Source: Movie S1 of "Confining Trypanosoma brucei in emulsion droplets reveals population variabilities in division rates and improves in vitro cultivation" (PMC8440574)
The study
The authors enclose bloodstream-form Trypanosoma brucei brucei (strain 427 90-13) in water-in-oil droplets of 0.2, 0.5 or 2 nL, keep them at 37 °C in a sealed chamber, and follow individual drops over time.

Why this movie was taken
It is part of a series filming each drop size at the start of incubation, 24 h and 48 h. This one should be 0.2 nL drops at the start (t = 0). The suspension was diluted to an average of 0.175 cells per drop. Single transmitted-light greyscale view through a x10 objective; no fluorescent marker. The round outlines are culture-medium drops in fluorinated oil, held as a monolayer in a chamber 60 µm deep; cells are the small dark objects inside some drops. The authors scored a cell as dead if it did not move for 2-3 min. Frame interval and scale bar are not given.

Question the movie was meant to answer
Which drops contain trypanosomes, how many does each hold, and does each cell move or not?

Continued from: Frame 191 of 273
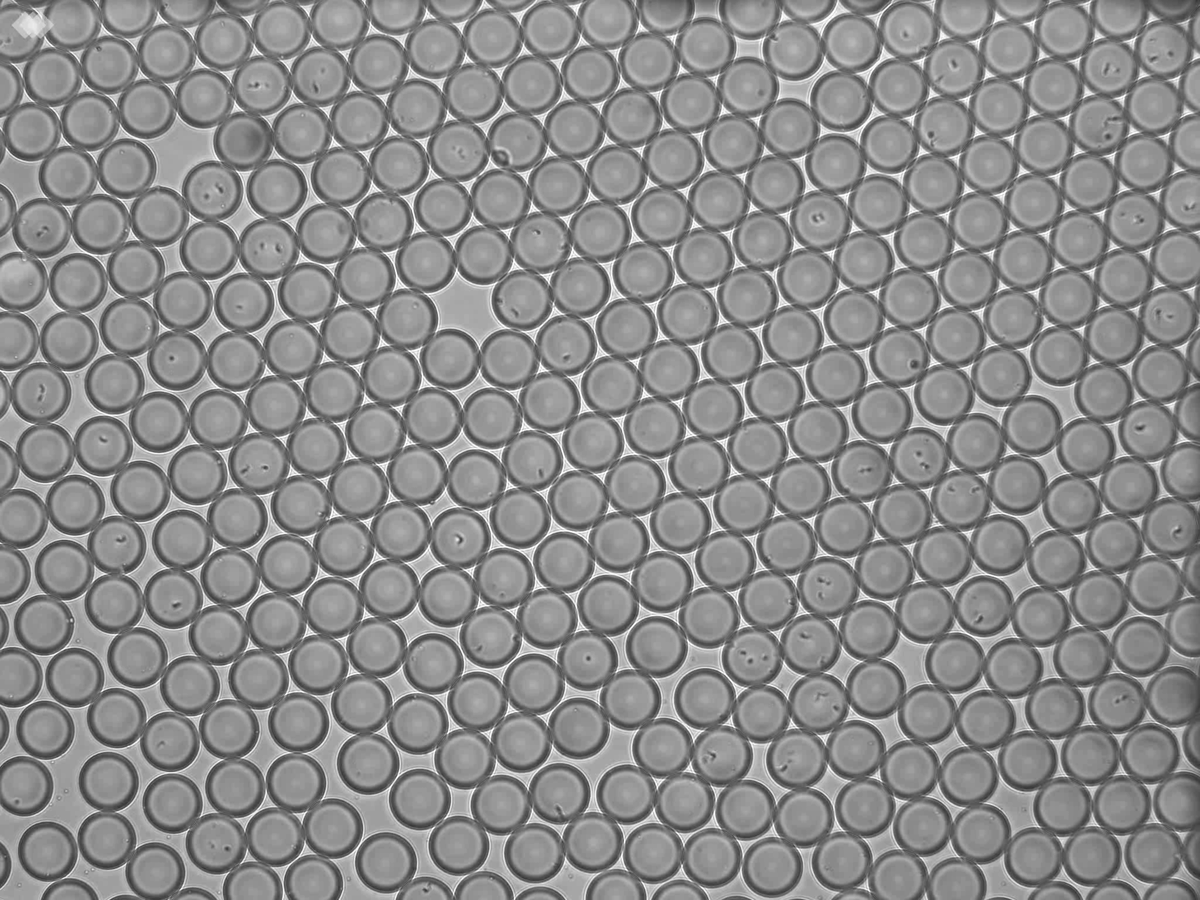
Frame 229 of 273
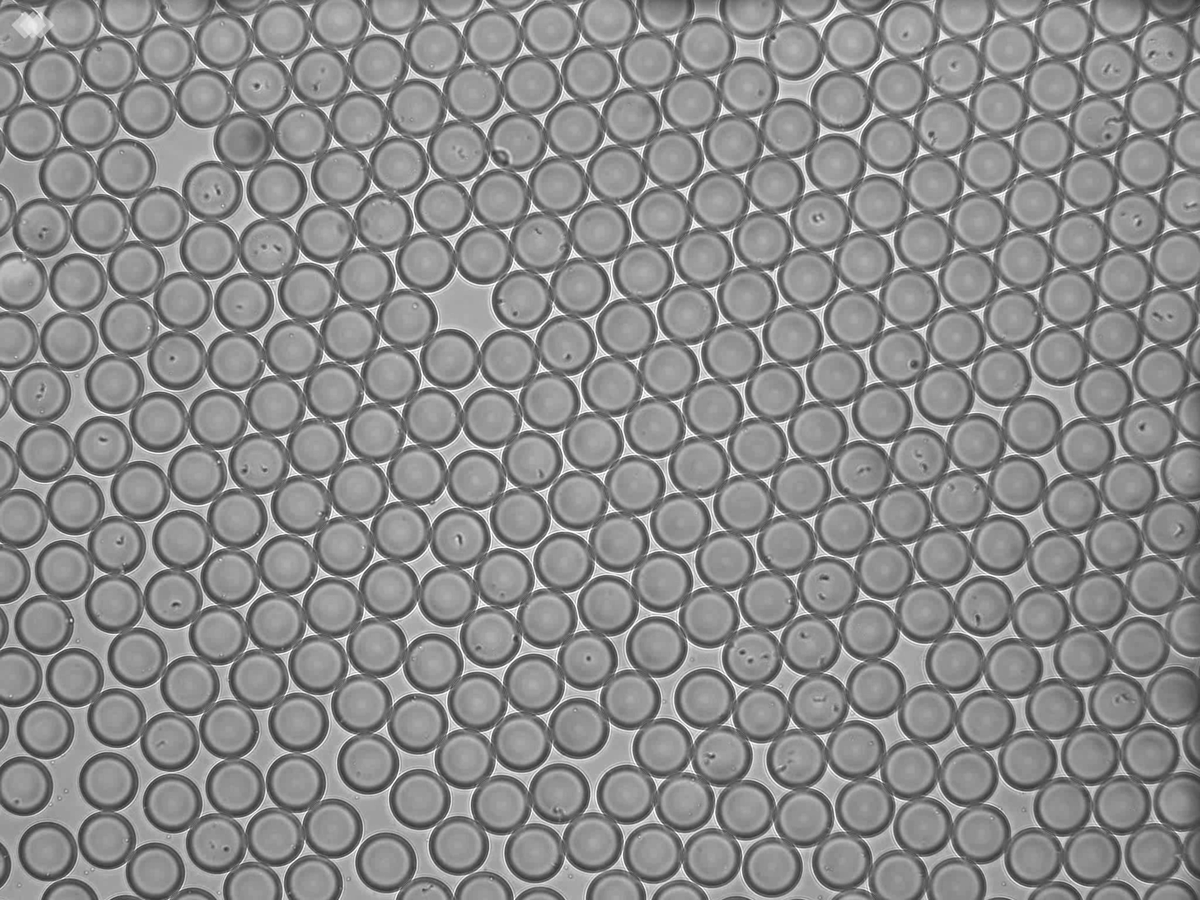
The trypanosomes are still actively flexing, and several reverse shapes they took earlier. The lone mid-field cell opens its hook into an upright, gently curved body in the first part of this interval and then largely holds it. In one left-hand drop two bodies change in opposite directions: one shortens from a slanted rod to a compact body by about frame 225, while its neighbour opens from a dot into a streak. A lone cell below them swings from slanted to nearly level and then arches. The oval mid-field cell becomes a dot by about frame 215 and begins to open again, and a body in an upper-left drop becomes compact.

This two-way traffic between rod and dot fits flagellar bending plus tilting out of the focal plane, and argues against progressive rounding-up of dying cells. Shape therefore remains a poor viability marker; repeated movement is the better one.

The round body and lower central dot stay unchanged, as does a small dot in a left-hand drop. Like the central dot's drop, that left-hand drop holds a moving cell in the companion movie, so it too probably contains a stopped or dead trypanosome; deaths cannot be confirmed from this recording alone. No drop shows clear division.

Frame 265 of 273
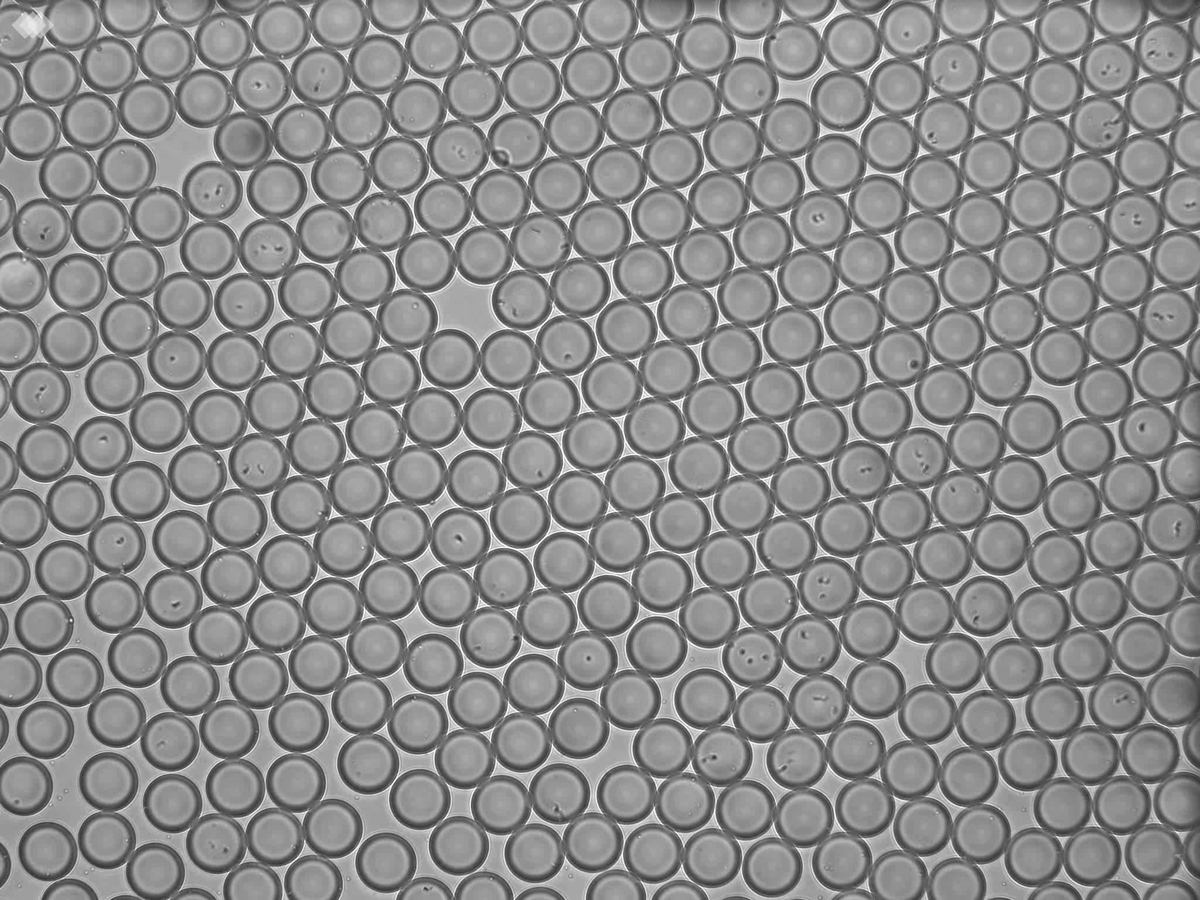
The trypanosomes are still flexing and tilting within their drops as the recording nears its end, with no visible collapse in motility. The lone mid-field cell holds its upright posture at first, then becomes a compact, slanted body by about frame 247 and stays fairly compact. In a left-hand drop, a compact body opens into a nearly level streak by about frame 244 and ends as a slanted rod, while an arched cell below it straightens. These changes in different directions fit flagellar bending and tilting better than a shared decline.

In the lower right-hand group, three bodies stay distinct as their angles change. That drop probably holds three cells; the companion movie with mostly single cells shows one moving cell in the same drop, which fits division between the two recordings. No division is seen within this one.

The round body and lower central dot remain unchanged. The first is probably debris and the second probably a stopped or dead cell, but without a time scale the 2–3 min death criterion cannot be applied.

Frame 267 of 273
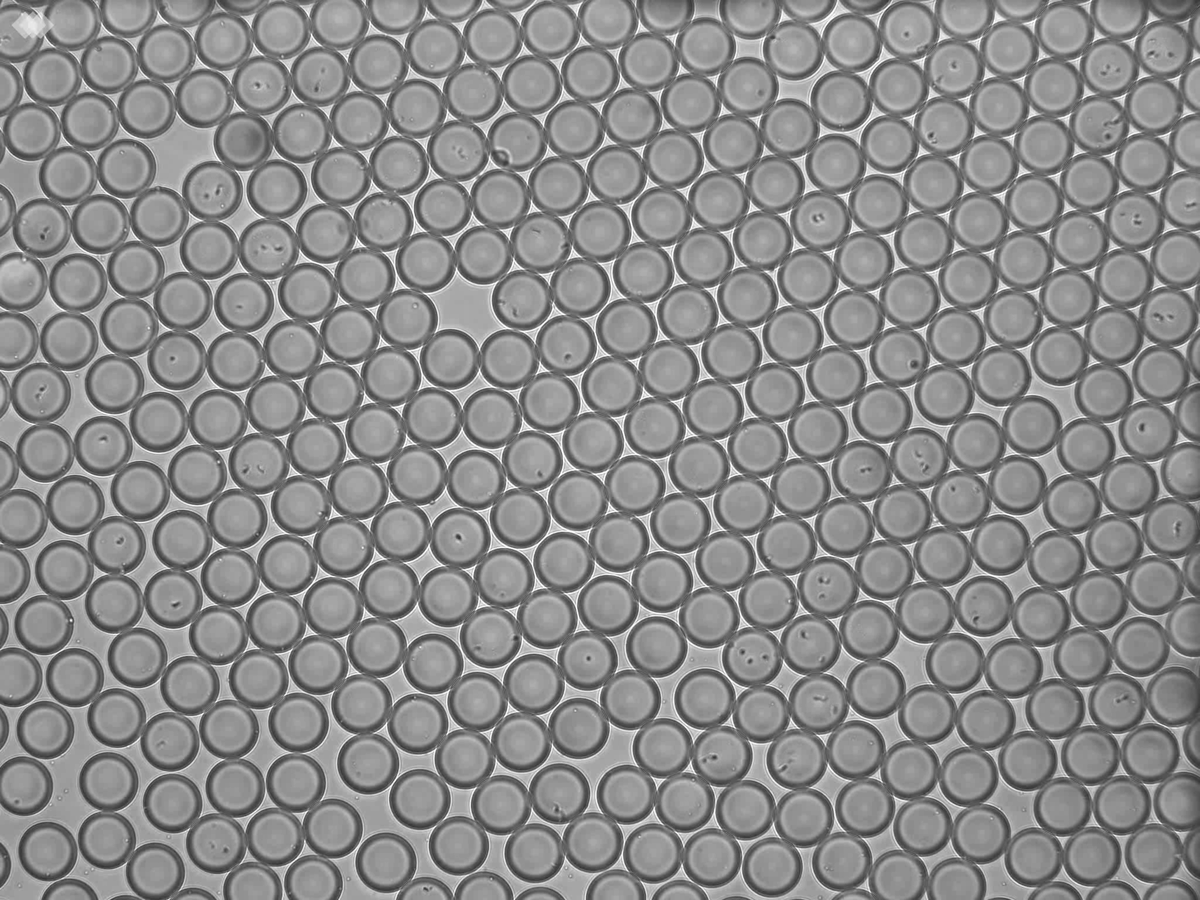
The trypanosomes hold nearly the same postures over these two frame steps, with slight flexing at most. The compact mid-field cell stays folded, the paired bodies in the upper-left drops keep their spacing, and the three-body group still shows three separate marks. No drop gains or loses a cell.

This brief quiet does not mean the cells are stopping, because the same cells changed shape strongly over longer stretches. It suggests that frames are closely spaced relative to whole-body bending and tilting. In other work, bloodstream-form flagella beat many times a second and cells reorient within seconds, so the frame interval is probably well under a second. If so, the whole movie may be shorter than the 2–3 min needed to score a death, although slow-moving cells filmed at longer intervals could look similar. The round body and lower central dot therefore remain unscored.

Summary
Each drop is a closed microculture: the oil confines any trypanosome with its own medium, waste and offspring. In other work, an attached flagellum drives these cells, powered by ATP made almost entirely by glycolysis, so sustained bending indicates that a cell is still energised.

At frame 1 most drops looked empty, and a minority held one to several dark bodies. By frame 37 many of these were bending and turning while their drops stayed still. Through frames 71–120, cells reoriented without leaving their part of the drop. Between frames 121 and 157 a lone mid-field cell swung through comma, S and hook shapes; it was upright by 229 and compact again by 247. Another hooked body opened into a rod by about 181, and one oval cell became a dot by about 215 and then reopened. These reversals argue against progressive death by rounding up. Activity persisted to frame 267, with no visible division, escape or general decline. The field drifts slightly out of focus from about frame 91 and only partly recovers after 190. Absolute times are unknown.

Two companion movies show the same drops. In one, most occupied drops hold a single moving cell; in the other, nearly all bodies are still. Drops whose bodies are still here hold moving cells in the first, so this recording most likely lies between them, at 24 h rather than t = 0 as the file order suggests.

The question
The movie answers it largely. About 41–43 of some 330 drops contain moving trypanosomes, and at least six more hold only still bodies that are probably stopped or dead cells: together near the 16% expected to receive a cell. More than half of the active drops seem to hold two or more bodies, a few three, but counts are uncertain because a bent cell can look like two (frames 121–157). The three-body drop in the lower right-hand group is the best case for several cells (frames 121–267). A lower central dot, a left-hand dot and a pair and a cluster in two upper drops never visibly move; their drops held moving cells in the companion movie. A round body on the right is still in all three movies and is probably debris. Without a time scale none can be scored dead from this recording alone.

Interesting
1. *Writhing without travel.* Cells bend strongly, yet the centres of well-isolated ones wander no more than about 7 µm, if the drop size is right. In other work, tumbling bloodstream forms stay within about 25 µm (PMC4752354). They might tumble in thin medium, be held at the interface, or simply be filmed too briefly. The behaviour is clear; its cause is not. Film at a known, fast frame rate, comparing drops with bulk medium and with methylcellulose-thickened medium.

2. *Unequal growth from single founders.* Random loading predicts about five drops here with two or more cells; far more show several bodies, while some active drops still seem to hold one and others only still ones. Division after encapsulation, at different rates and with some deaths, probably explains this better than clumped loading. Confidence is moderate, because it rests on the inferred order of the recordings. Follow each drop at short intervals and label DNA to count nuclei and kinetoplasts.

3. *Uneven activity within one cell.* The lone mid-field cell alternates large swings with steadier postures (frames 121–265). This might reflect changes in beat direction or pauses, or only tilt out of focus. Confidence is low. Use high-speed, higher-magnification imaging with a flagellar marker.

